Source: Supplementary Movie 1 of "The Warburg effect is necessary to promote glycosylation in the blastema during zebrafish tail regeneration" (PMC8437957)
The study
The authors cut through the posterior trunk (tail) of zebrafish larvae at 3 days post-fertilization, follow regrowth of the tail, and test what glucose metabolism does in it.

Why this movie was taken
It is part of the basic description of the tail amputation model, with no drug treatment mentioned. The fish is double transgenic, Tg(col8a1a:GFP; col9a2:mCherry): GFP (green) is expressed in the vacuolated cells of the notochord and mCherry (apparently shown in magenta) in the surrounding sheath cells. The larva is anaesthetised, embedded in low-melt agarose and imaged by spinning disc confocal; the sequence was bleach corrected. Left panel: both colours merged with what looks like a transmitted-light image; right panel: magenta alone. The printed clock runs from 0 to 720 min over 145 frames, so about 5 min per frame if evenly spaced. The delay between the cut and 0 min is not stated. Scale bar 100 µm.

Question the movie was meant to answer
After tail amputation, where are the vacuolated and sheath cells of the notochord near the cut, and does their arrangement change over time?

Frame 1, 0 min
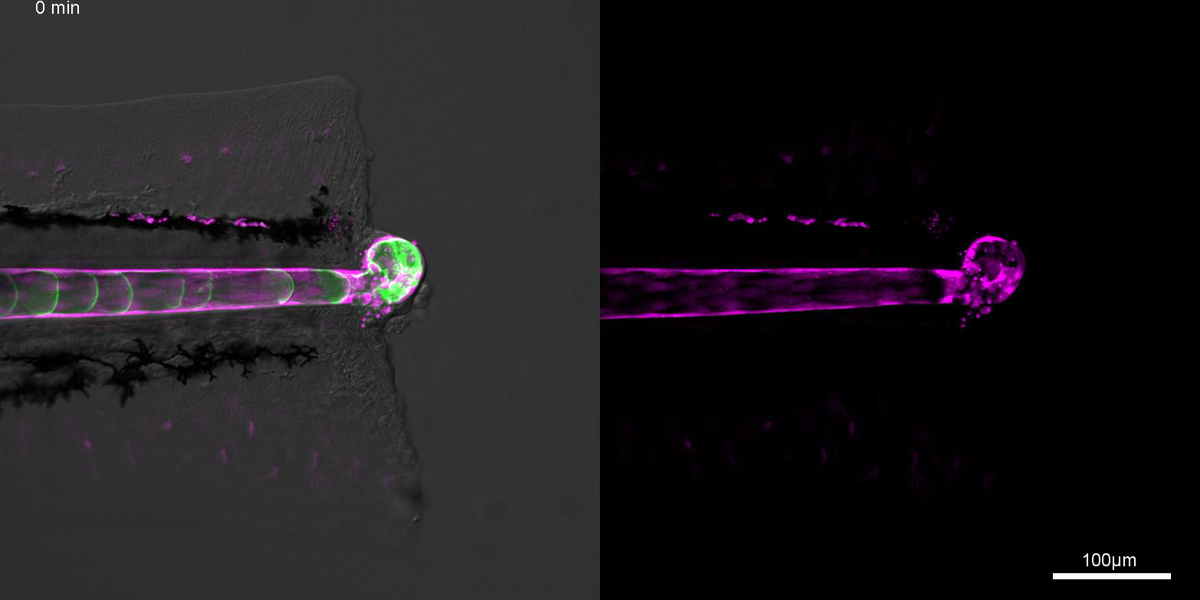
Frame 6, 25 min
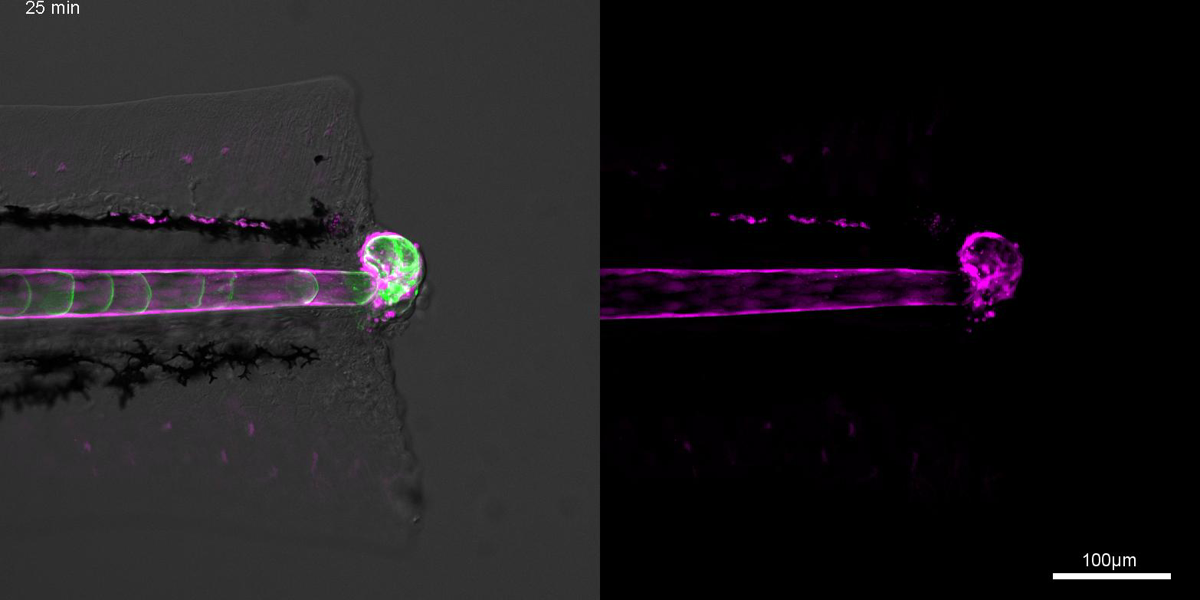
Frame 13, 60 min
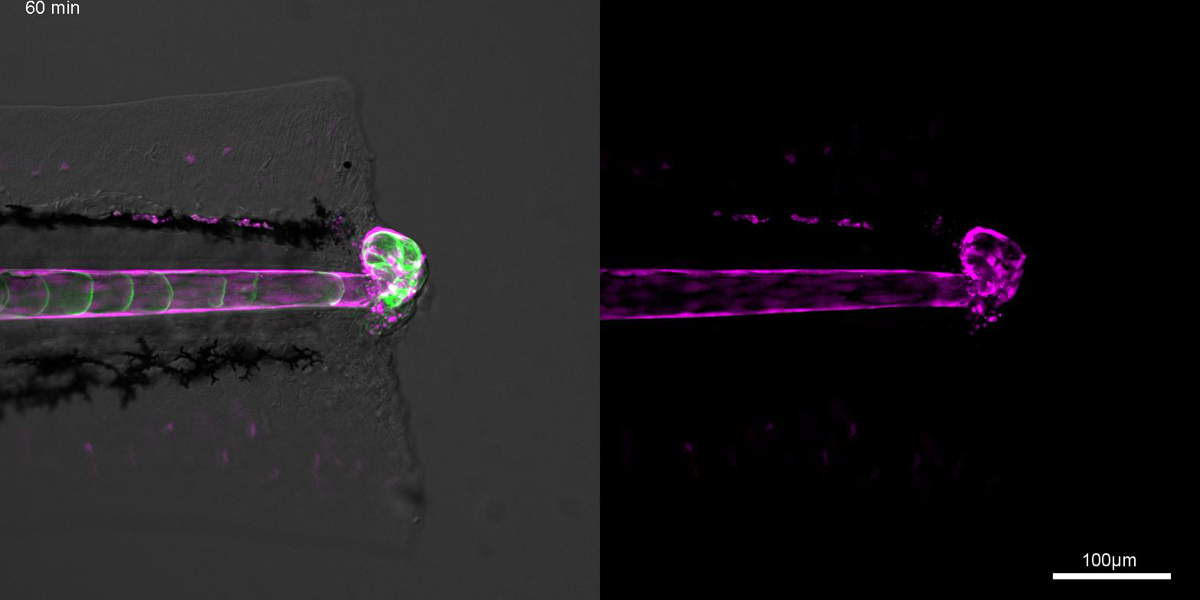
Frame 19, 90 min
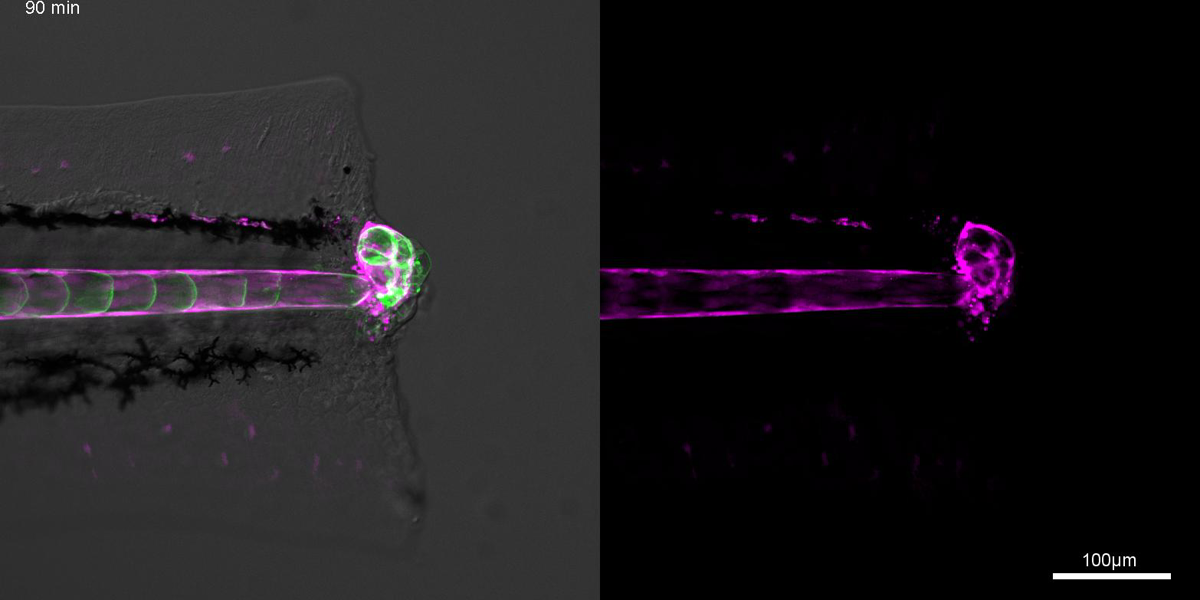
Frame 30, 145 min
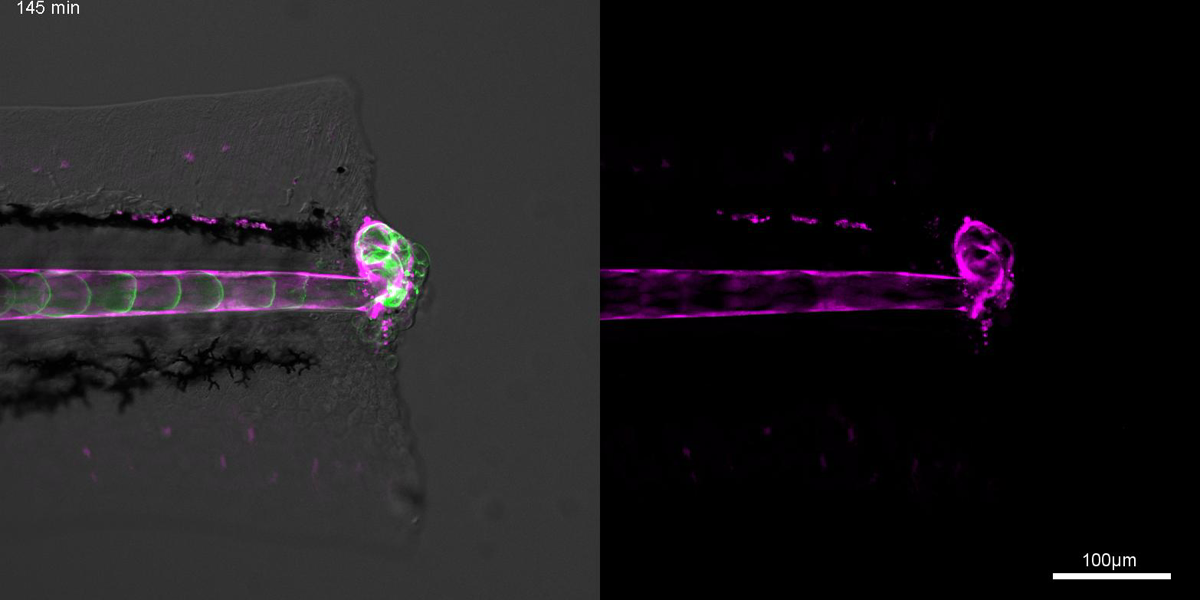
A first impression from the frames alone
Most of the expelled column is supplied from beyond the field. Seen: boundaries farthest from the cut advance nearly as far as those at the opening in most intervals, and new boundaries keep entering with only mild local stretching. The length fed into the bead is therefore not made up by stretching within the imaged 300 µm or so. Inference: notochord far from the wound must slide, thin or shorten, so the mechanical injury probably extends well into the trunk. This could matter for later body length and for where cells for regrowth come from.

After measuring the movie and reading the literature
Notochord slides toward the cut, refilled from beyond
In one larval zebrafish with its tail cut, the column of notochord cells slid more than 200 micrometres toward the wound in 12 hours and was refilled from the unseen trunk, while tissue beside it moved less than about 20 micrometres.

What was not tested comes first: one fish, no uncut control, no view of the trunk beyond the field and no force or drug test. Claims are limited to that fish and field.

Within it, the notochord core slides toward the cut for 12 hours. All 12 of 12 tracked boundaries moved net that way, and five entered at the trunk side. Where tracks bracket most intervals, total movement was 225 µm at 51 µm from the edge and 278 µm at 256 µm. The in/out length ratio was 0.80 and stayed at 0.79-0.84 when any one of ten tracks was left out. Texture matching gave 212 to 257 µm. Neighbouring tissue ended 3-18 µm the other way, after an early drift of a few micrometres toward the cut. The motion is therefore sliding, not drift. Speed changes coincide across about 160 µm, well above a shifted-time null.

Three parts of the first reading fail or narrow. Far speed was at least three quarters of near speed in only 3 of 7 time windows. Stretching was not always mild: three of eight segments lengthened by 33-44%. And the headline is wrong about material: a boundary 48 µm from the edge at the start was still inside at the end, so what was expelled during the movie was already in view. Notochord from beyond refilled the space.

That unseen notochord must move is supported at the edge. How far it does so is not known; extrapolation is unusable. Thinning was not seen at the edge. The last entering cell was unusually long, which could be stretch or natural variation.

The cause is open. Romero and colleagues, the nearest paper opened, reported 4.4% trunk contraction and proposed that pressure forces notochord cells out. Here tissue beside the notochord ended about 5% shorter, but dorsal shortening was nearly complete by four hours while the core moved a further 110 µm; ventral tissue had even lengthened at two hours. Other strips shortened less or lengthened. Local shortening alone therefore fits poorly; stored pressure, rostral shortening and active migration remain possible.

The source paper reports repositioning and shows stills. All six main figures and Supplementary Figures 1-3 were viewed, and none measures this flow. What is new is a quantified, long-lasting slide of a known extrusion process. Whole-trunk imaging against somites, with uncut controls, would settle its reach.

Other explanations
1. Larva or stage drift: <0.02. Against: neighbours end -3 to -18 µm while the core goes +212 to +257 µm. For: only a few µm of early caudal drift.
2. Focus or optical pattern: 0.02. Boundaries keep order for up to 145 frames; ventral pigment does blur.
3. Local stretching as the main supply: 0.05. It gives about 20% between x = 26 and 256 µm, more near the opening.
4. Volume rather than length balance: 0.6 that it matters. Assuming a round section, five tracked segments all lost volume (52->36, 47->33, 40->30, 51->34, 51->41 thousand µm³). Wall choice and image plane make this provisional.
5. Trunk shortening alone supplies all of it: 0.2. About 5% of an assumed 2 mm trunk is about 100 µm, less than 222 µm, and timing fits poorly. Total trunk length was not imaged.
6. Active cell migration, the source paper's word: 0.2. Synchronous flow favours passive transport but does not exclude it.
7. Movement stops just outside the field: 0.25. Untested.

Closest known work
PMC6167316 (Romero 2018; opened in passages): nearest. Same: notochord cells leave the sheath within minutes, appear passively forced to the open end, trunk contracts 4.4% by 2 hpe over about eight somites, pressure build-up proposed. New here: 12 h displacement at known positions, sliding against neighbouring tissue, about 80% refill from beyond the field, and a time course that local shortening does not match well. Its supplementary figures and movie were not seen and may show part of this.
PMC5811212 (Lopez-Baez 2018; opened in passages): wounds change notochord cellularity; sheath cells plug the wound, proposed to limit turgor loss. No long-range sliding found.
PMC6309551 (opened in passages): amputation protocol.
PMC13193012 (opened in passages): calls the bead an injury-induced extrusion; no flow measurement found.
PMC8327291 and PMC7012607 (not opened; abstract openings): notochord pressure in elongation and vacuoles in spine formation; no amputation.

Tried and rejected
Direct long-gap registration of fin and ventral pigment failed; chained matching was used. Wall peak-picking failed near the bead; half-maximum envelope used instead. Zero-displacement extrapolation was unstable. Bead outline went 3367 -> about 4300 -> 3205 µm²: no steady growth, but it cannot tell compaction, cell loss or out-of-plane growth apart. Tracks 5 and 8 wandered and were excluded from sums. My earlier statements that only one track was excluded, that entering segments do not lengthen, and that shortening simply agrees with Romero were corrected after checks.

